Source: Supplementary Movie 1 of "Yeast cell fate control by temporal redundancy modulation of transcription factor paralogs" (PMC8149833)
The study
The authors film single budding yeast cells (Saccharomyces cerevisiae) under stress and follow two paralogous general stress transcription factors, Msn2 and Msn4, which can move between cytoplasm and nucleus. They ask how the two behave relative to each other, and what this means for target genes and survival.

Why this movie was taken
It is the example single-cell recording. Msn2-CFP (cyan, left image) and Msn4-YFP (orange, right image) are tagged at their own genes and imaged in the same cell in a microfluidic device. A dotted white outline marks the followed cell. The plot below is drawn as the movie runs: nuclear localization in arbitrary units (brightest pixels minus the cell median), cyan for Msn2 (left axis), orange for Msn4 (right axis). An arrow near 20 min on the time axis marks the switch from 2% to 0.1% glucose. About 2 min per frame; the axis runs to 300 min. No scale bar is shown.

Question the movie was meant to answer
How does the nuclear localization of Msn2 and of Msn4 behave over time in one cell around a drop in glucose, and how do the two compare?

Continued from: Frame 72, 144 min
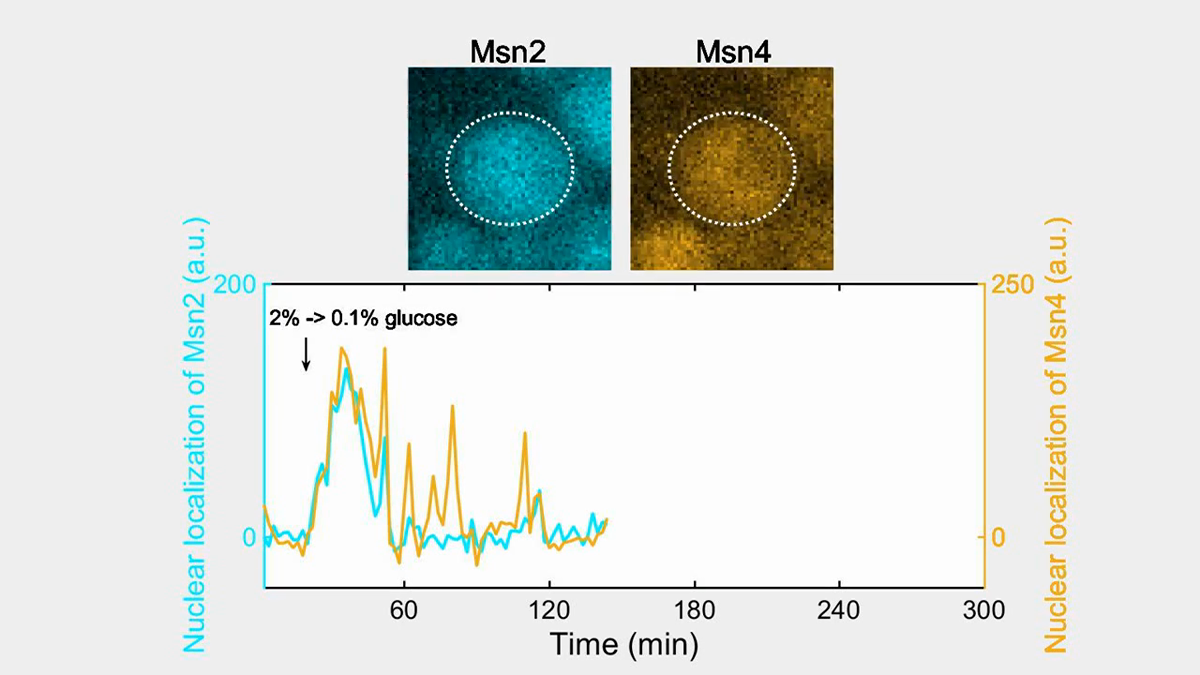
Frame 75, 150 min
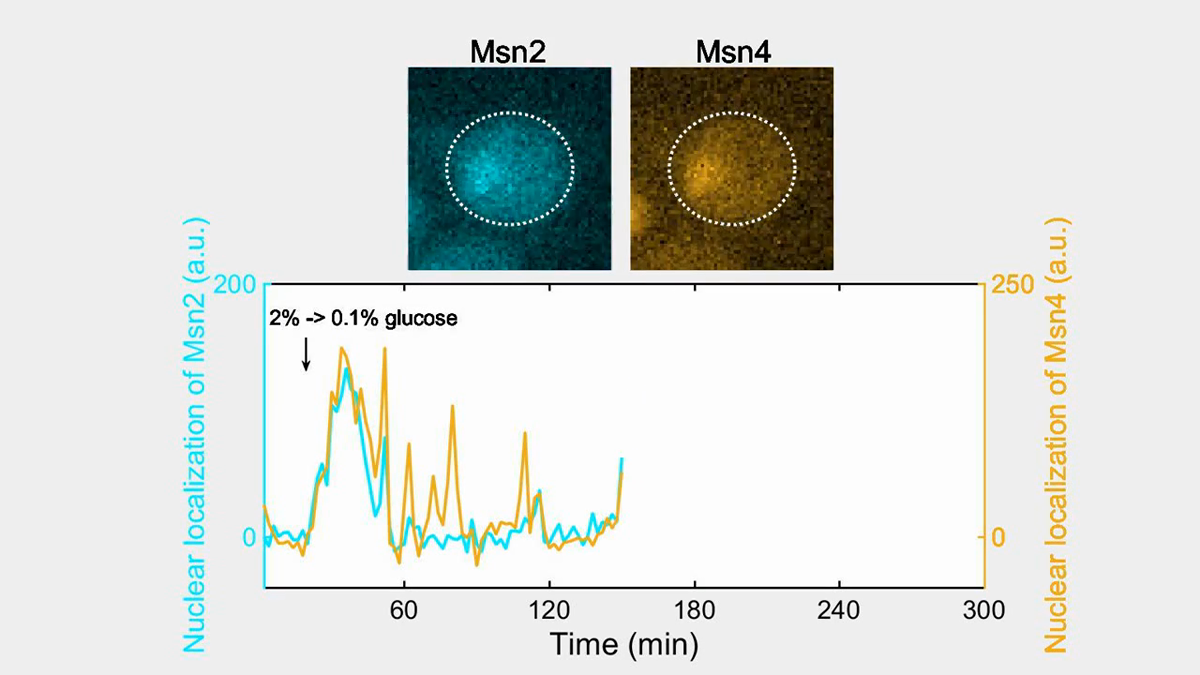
The cell breaks its quiet spell by sending both paralogues into the nucleus together. Msn2 and Msn4 are still mostly diffuse at 146-148 min, with scores no higher than about 20. By 150 min each has a compact focus in the same place, and both scores jump to about 60-65 on their own scales.

This is Msn2's first strong entry since the second burst, so lasting desensitisation now looks unlikely. Msn2 reaches nearly half its first peak and Msn4 only about a third, whereas at 80 min Msn4 rose higher without Msn2. A fixed difference in sensitivity to one signal cannot easily explain both. PKA activity probably fell again and released both, with the earlier Msn4-only pulses reflecting extra fluctuations in Msn4's own import or export.

The surrounding cells change abruptly in the same frame, so a shift or tracking jump remains possible, and later frames must show whether the entry lasts.

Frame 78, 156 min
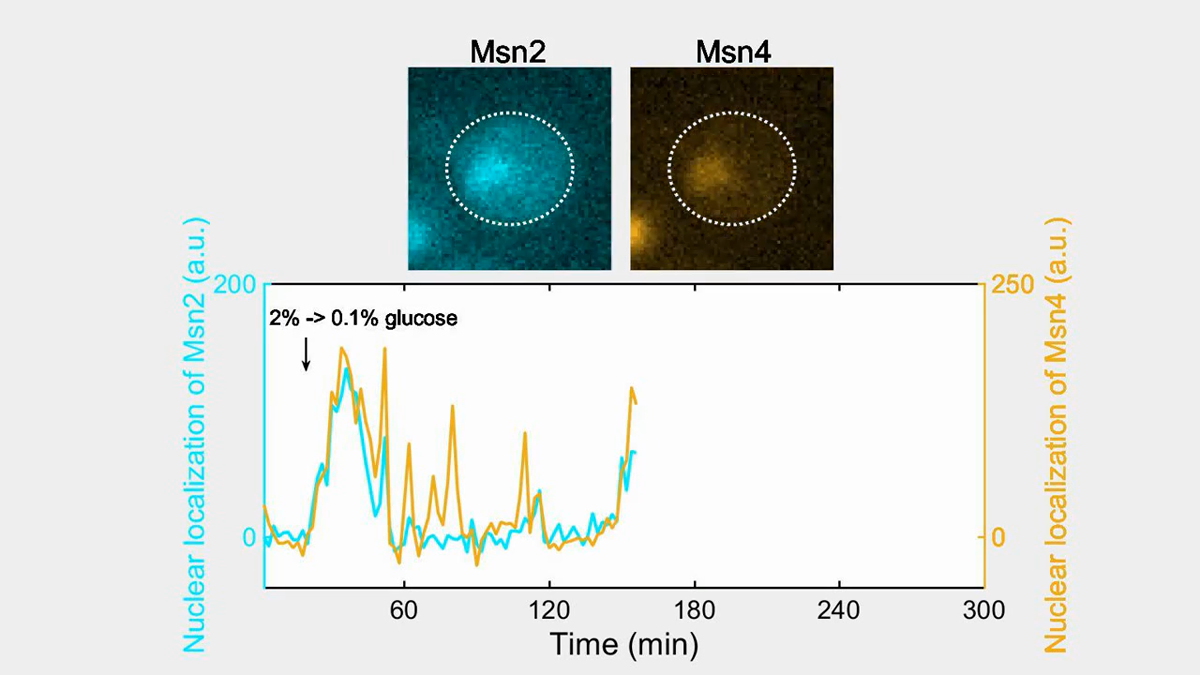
The cell sustains its joint entry, holding both paralogues in the nucleus for at least 6 min and accumulating more Msn4. The two foci stay compact and overlapping in every frame while the neighbours change, so the tracking jump I raised at 150 min is now unlikely. PKA activity has probably stayed low enough to keep import ahead of export.

Msn4 climbs steeply to about 150 at 154 min, roughly 80% of its first peak, and is still about 130 now. Msn2 dips to about 40 at 152 min without losing its focus, then holds near 67, about half its peak. Msn2's relative lead at 150 min was therefore transient and weak evidence on sensitivity. The stronger contrast is with 80 min, when similar Msn4 came with no Msn2: a shared signal seems to drive this entry, while Msn4 probably also fluctuates on its own.

Msn4's dimmer image at 156 min probably reflects display rescaling as a neighbour's bright, presumably nuclear, spot appears.

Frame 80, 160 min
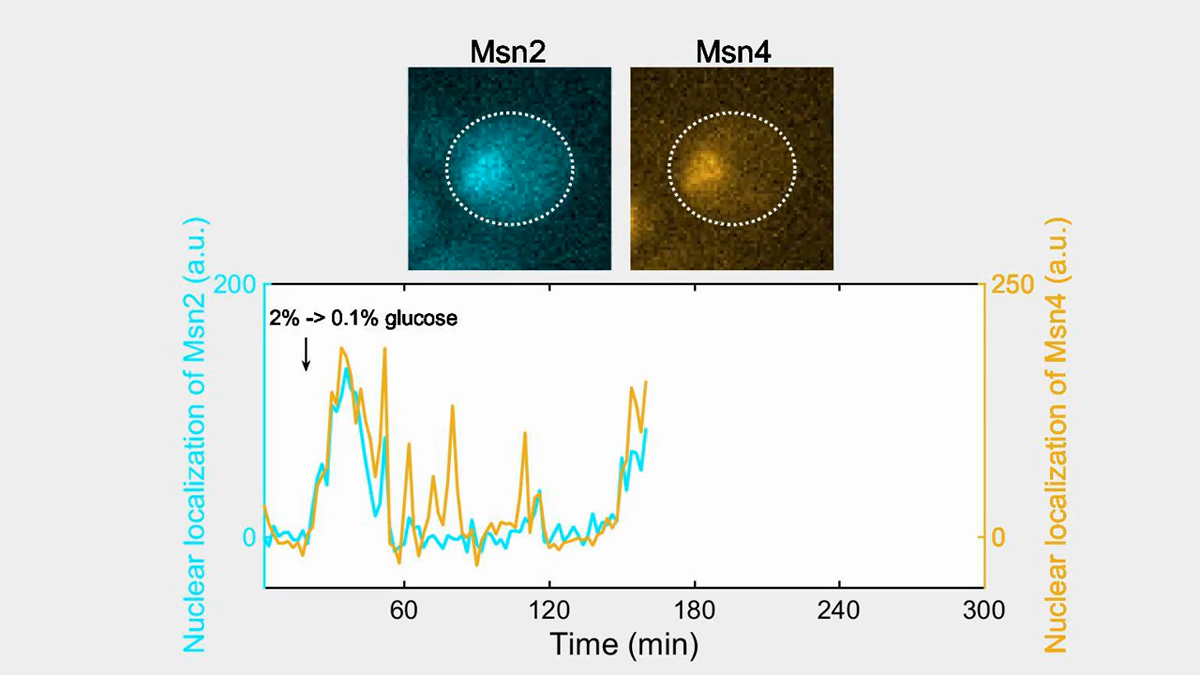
The cell keeps both paralogues in its nucleus, so the joint entry has now lasted about 10 min, longer than any since the first burst, and is still strengthening. Msn2 and Msn4 slip together at 158 min (to about 53 and 103) and rise together by 160 min (to about 86 and 153), while their overlapping foci never dissolve. Msn2 is now at its highest since the first burst, at about two thirds of that peak, with Msn4 at about four fifths. PKA activity has probably stayed low, keeping import ahead of export. The shared dip could be a small fluctuation in that signal, but a slight focus change would look the same, so it adds little evidence for coupling.

The neighbour at the field edge loses its bright, presumably nuclear, spot in both channels by 158 min while the followed cell keeps its own. If this is export rather than movement, it again suggests fluctuations within each cell. Msn4's recovered brightness here fits display rescaling.

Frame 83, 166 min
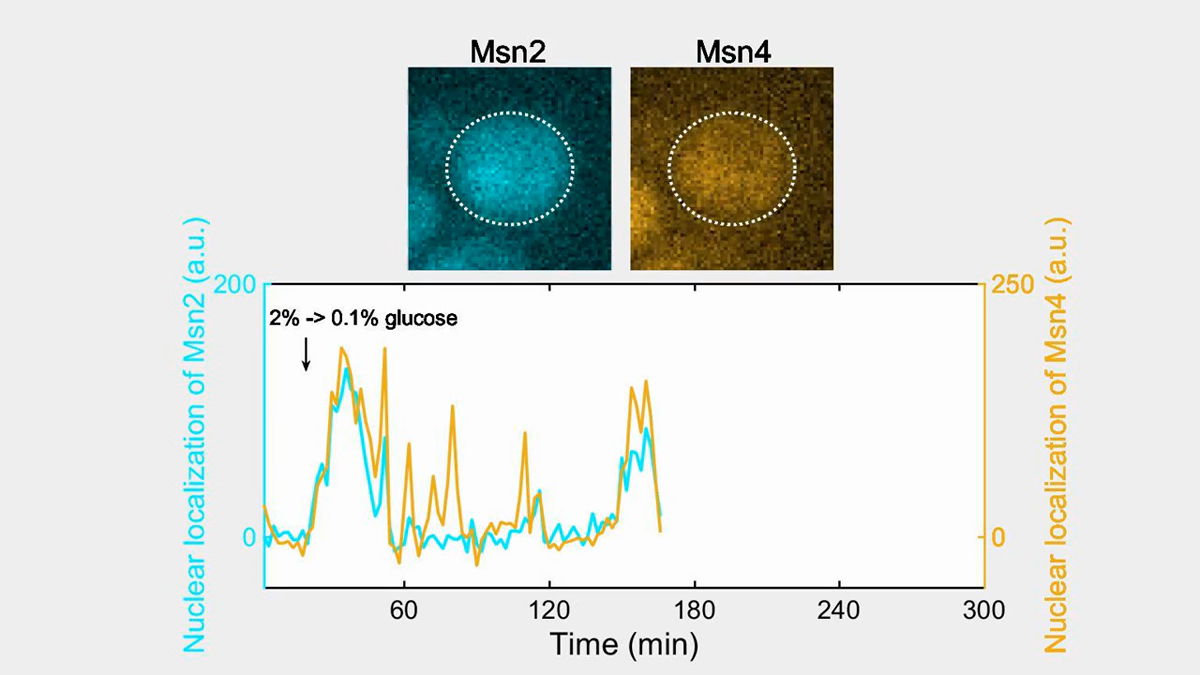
The cell ends its joint entry by exporting both paralogues together, about 14 min after it began. Msn2 and Msn4 fall step by step from their 160 min values: the foci are still clear at 162 min (about 73 and 118), faint and broad at 164 min (about 43 and 54), and nearly lost by 166 min (about 17 and 5). PKA activity has probably recovered again, rephosphorylating both proteins so that export overtakes import. The graded fall over about 6 min makes this more convincing as export than the one-frame collapse at 54 min. The rest of the cell looks brighter, as returning protein would predict, but display rescaling could contribute.

The matched start and end favour a common signal for this episode. Msn4 drops at least as fast as Msn2, proportionally, so its retention at 48 min did not reflect a fixed, slower export. That leaves the Msn4-only pulses better explained by greater sensitivity or its own fluctuations.

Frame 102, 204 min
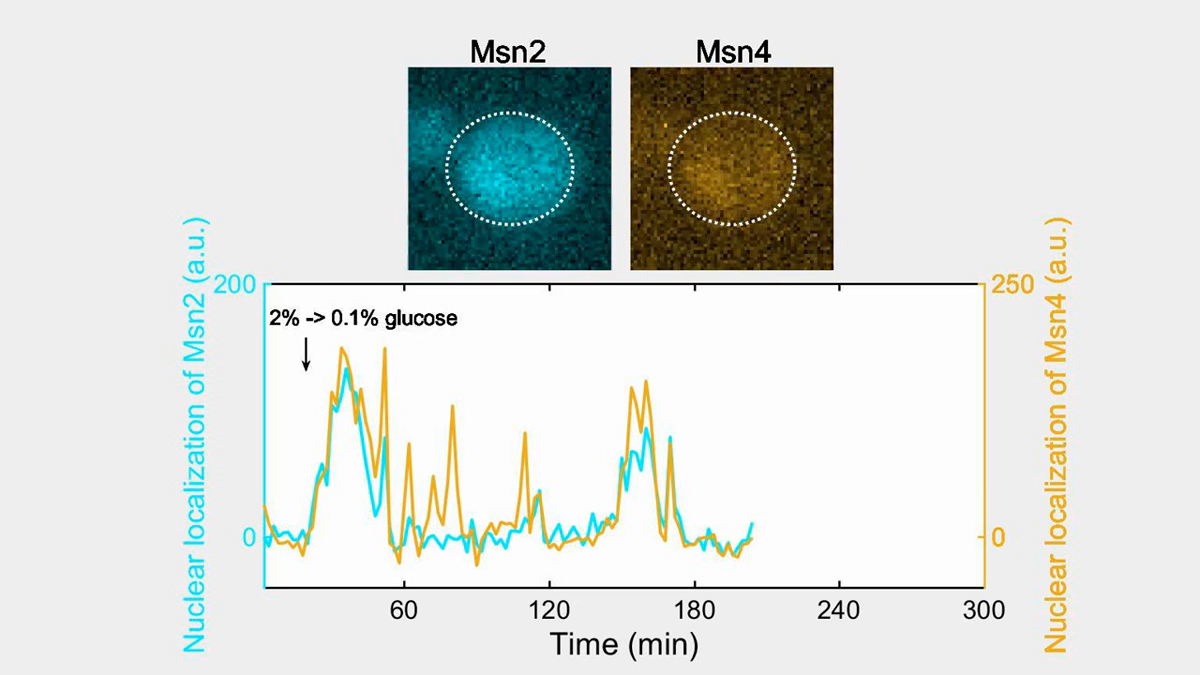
The cell follows its long joint entry with one more brief shared pulse, then keeps both paralogues cytoplasmic for nearly 30 min, about as long as the quiet spell at 118-148 min. The trace shows Msn2 and Msn4 jumping together at 170 min (about 80 and 90). By 172 min only weak foci remain in the same place, and both scores are near zero by 176-178 min. PKA activity probably dipped once more before recovering.

This pulse was about as short as the one at 62 min and brought a similar nuclear Msn4 score, but Msn2 reached about 80 rather than 15. Pulse brevity therefore cannot explain Msn2's earlier absence, and fixed greater Msn4 sensitivity looks weaker. Fluctuations specific to each factor, or a changing Msn2 responsiveness, fit better.

Meanwhile the cell is losing Msn4: measured against background noise, its signal is down by over 40% from its maximum near 100-120 min, while Msn2 holds. Falling synthesis, turnover or YFP bleaching could each contribute. At 204 min both look slightly uneven on the same side, with scores within noise.

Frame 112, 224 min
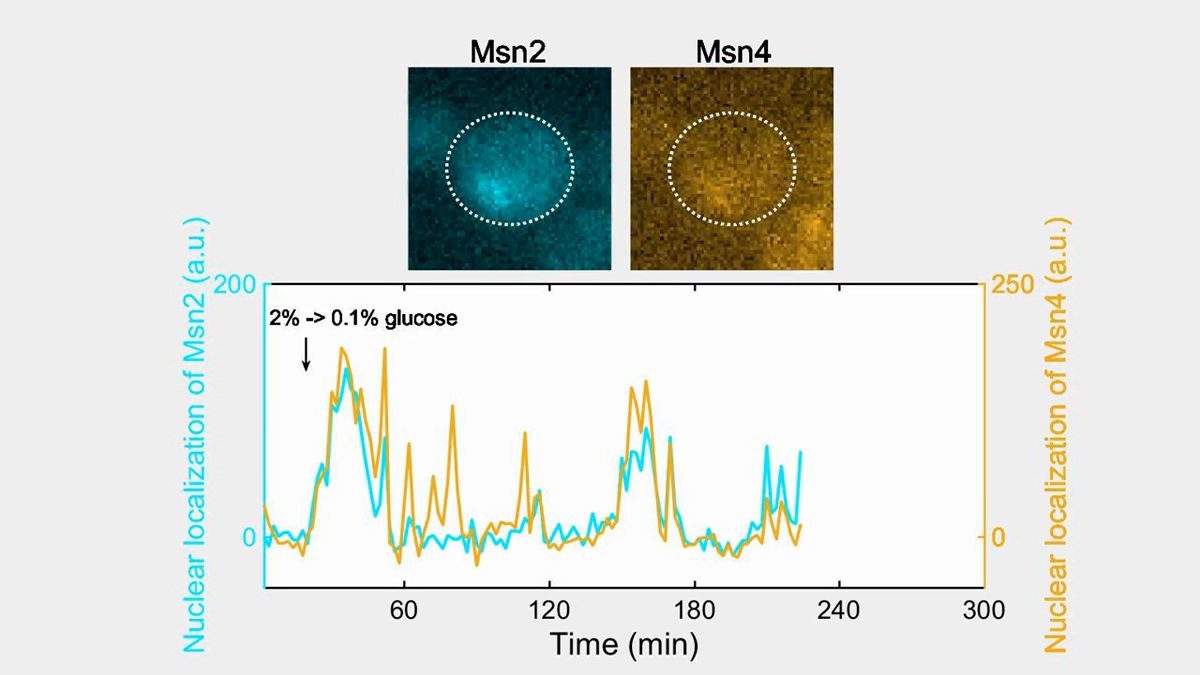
The cell breaks its quiet spell with three brief nuclear pulses in which Msn2 scores higher than Msn4. Msn2 jumps to about 70 at 210 min as a compact focus, falls back, returns to about 55 near 216 min, and refocuses by 224 min at about 67, roughly half its first peak. Msn4 scores only about 40 and 35 in the first two and about 10 in the third.

Much of this apparent reversal comes from a smaller Msn4 pool. The cell's whole Msn4 signal is now about half of what it was near 100 min, while Msn2 has not fallen. Relative to its own diluted cytoplasm, Msn4 concentrates over Msn2's focus in all three pulses about as strongly as it did at 150 min, including the faint patch at 224 min. The cell is therefore importing both factors together, as shared dips in PKA activity would predict. Bleaching may contribute to the loss, but the earlier rise in Msn4 under the same illumination makes it an incomplete account; lower synthesis or faster turnover is also possible. Any remaining Msn2 bias is too small to demand separate regulation.

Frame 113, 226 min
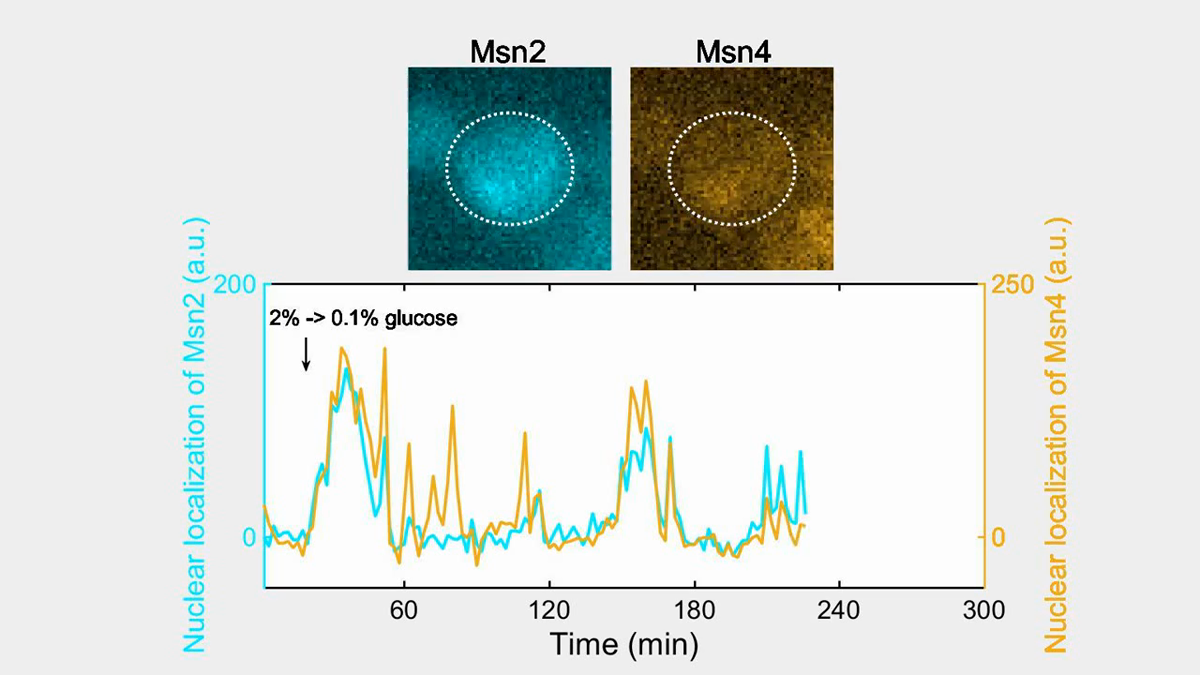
The cell ends its third Msn2 pulse within one frame. Msn2's compact focus spreads into a broad patch, and its score falls from about 67 to near 20-30, much as it did after the pulses at 210 and 216 min. PKA or another kinase has probably rephosphorylated Msn2, tipping the balance back to export. The rest of the cell looks brighter in Msn2, as returning protein would predict, but the background brightens too, so display rescaling contributes.

Msn4 lags: its faint patch persists where Msn2 gathered, with a score still near 10. The patch is low only because little Msn4 is left; against its own cytoplasm it stands out in both frames, so it is probably a real, weak nuclear entry that is slightly slower to leave. This pulse is therefore not the mirror image of 80 min, when Msn2 was plentiful yet absent from the nucleus. It supports a shared signal read through unequal pools, with small differences between the factors in export.

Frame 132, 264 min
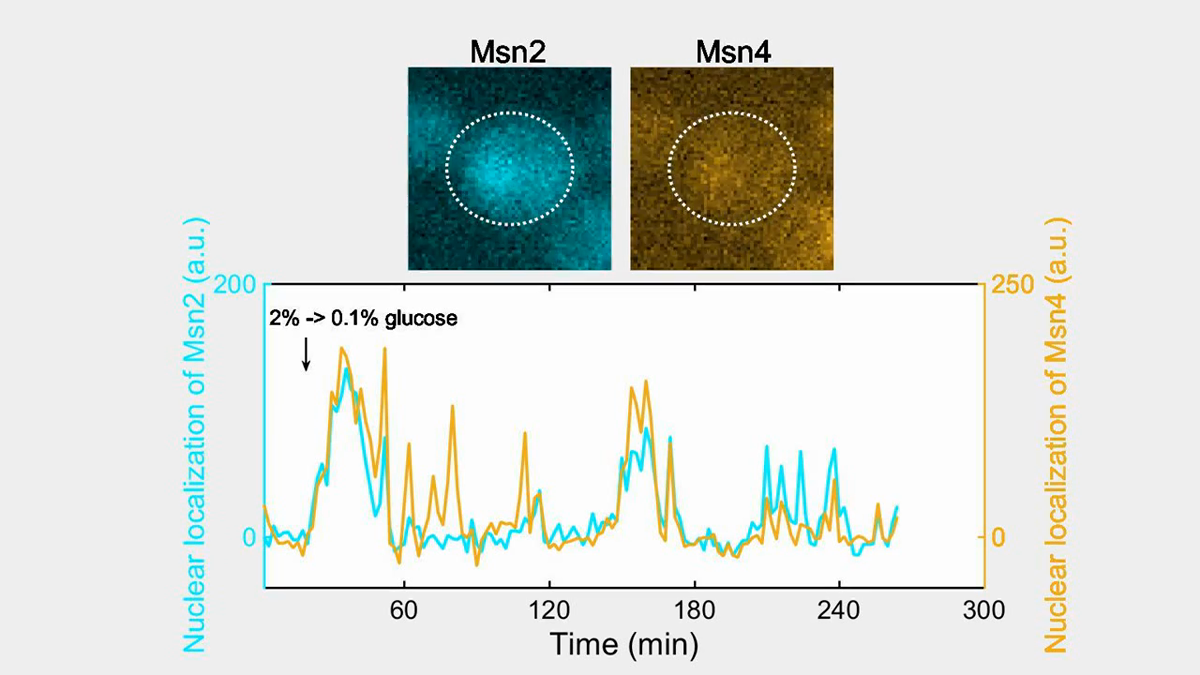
The cell fires one more clear joint pulse, returns both paralogues to the cytoplasm, and then makes weak re-entries. Msn2 builds over about three frames to roughly 70 at 238 min; Msn4 flickers at 234 min and peaks with it at about 55, and both form foci in the same place. Both are back in the cytoplasm by 246 min, probably as PKA activity recovers.

Msn4's score is only about a third of its first peak, against half for Msn2. Yet the cell's Msn4 pool is now less than half of its maximum, and relative to that pool Msn4 is as enriched in the nucleus as in the joint pulse at 170 min; Msn2 is too. The response has kept its balance while the amount of Msn4 has dropped, which again suggests a common signal.

At 256 min Msn4 forms a small patch (about 30) with a slight Msn2 excess on the same side, gone by 258 min. At 264 min both gather weakly again in the same place, with scores near 25 and 20. Both look like slight joint entries rather than noise, though each is close to the limit of detection.

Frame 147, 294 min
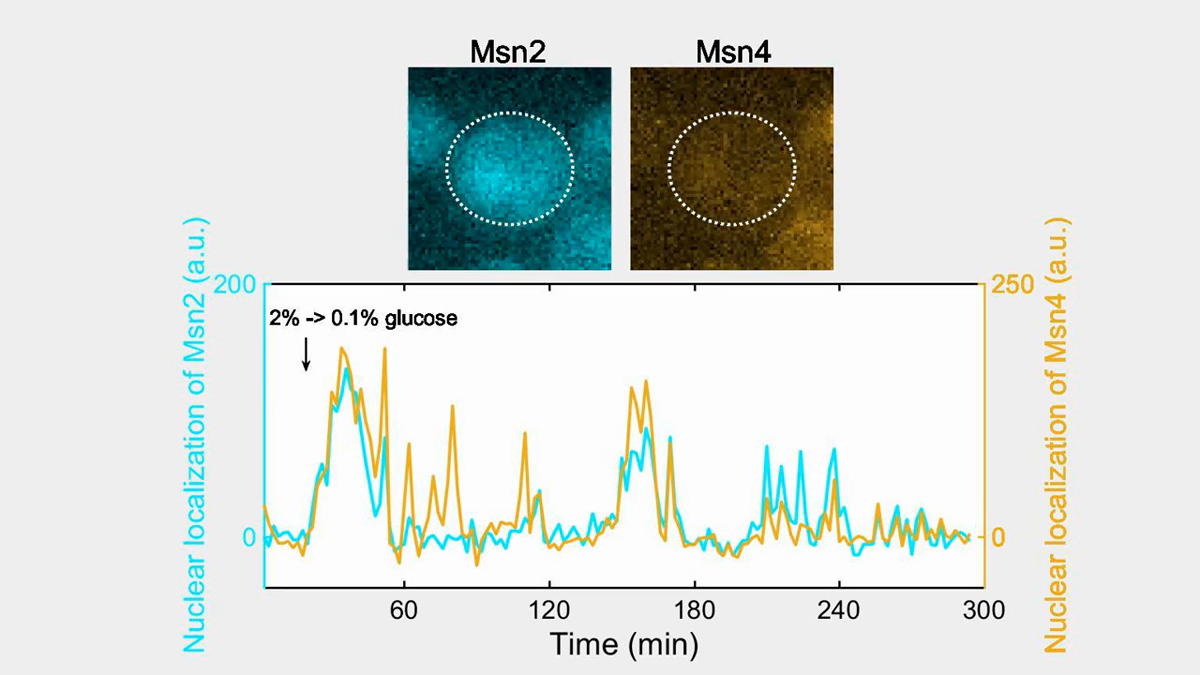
The cell lets its nuclear responses fade, spending the last half hour in 0.1% glucose with both paralogues almost entirely cytoplasmic. The patches at 264 min disperse by 270 min, then Msn2 and Msn4 gather weakly on the same side at 274 min, with scores of only about 20-25, and more faintly at 282 min. Their shared place and timing suggest slight joint entries, probably small dips in PKA activity. By 290-294 min both scores are near zero, and Msn2's remaining unevenness has no compact nucleus behind it. Restored PKA activity would explain this, but earlier lulls also ended in pulses, so lasting adaptation is unproven.

Msn4 is now low here, at about 40% of its maximum near 100 min, while a neighbour under the same light keeps a steady, clearly brighter Msn4 signal over the last hour and Msn2 in this cell remains strong. The loss is therefore mostly this cell's own, and it accounts for much of the late Msn2 bias.

Overall, the paralogues share the initial burst, the long joint entry and the late pulses, whereas at 72-80 min Msn4 enters without Msn2. A common signal plus fluctuations in Msn4's level and localization, or in Msn2's responsiveness, fits this.

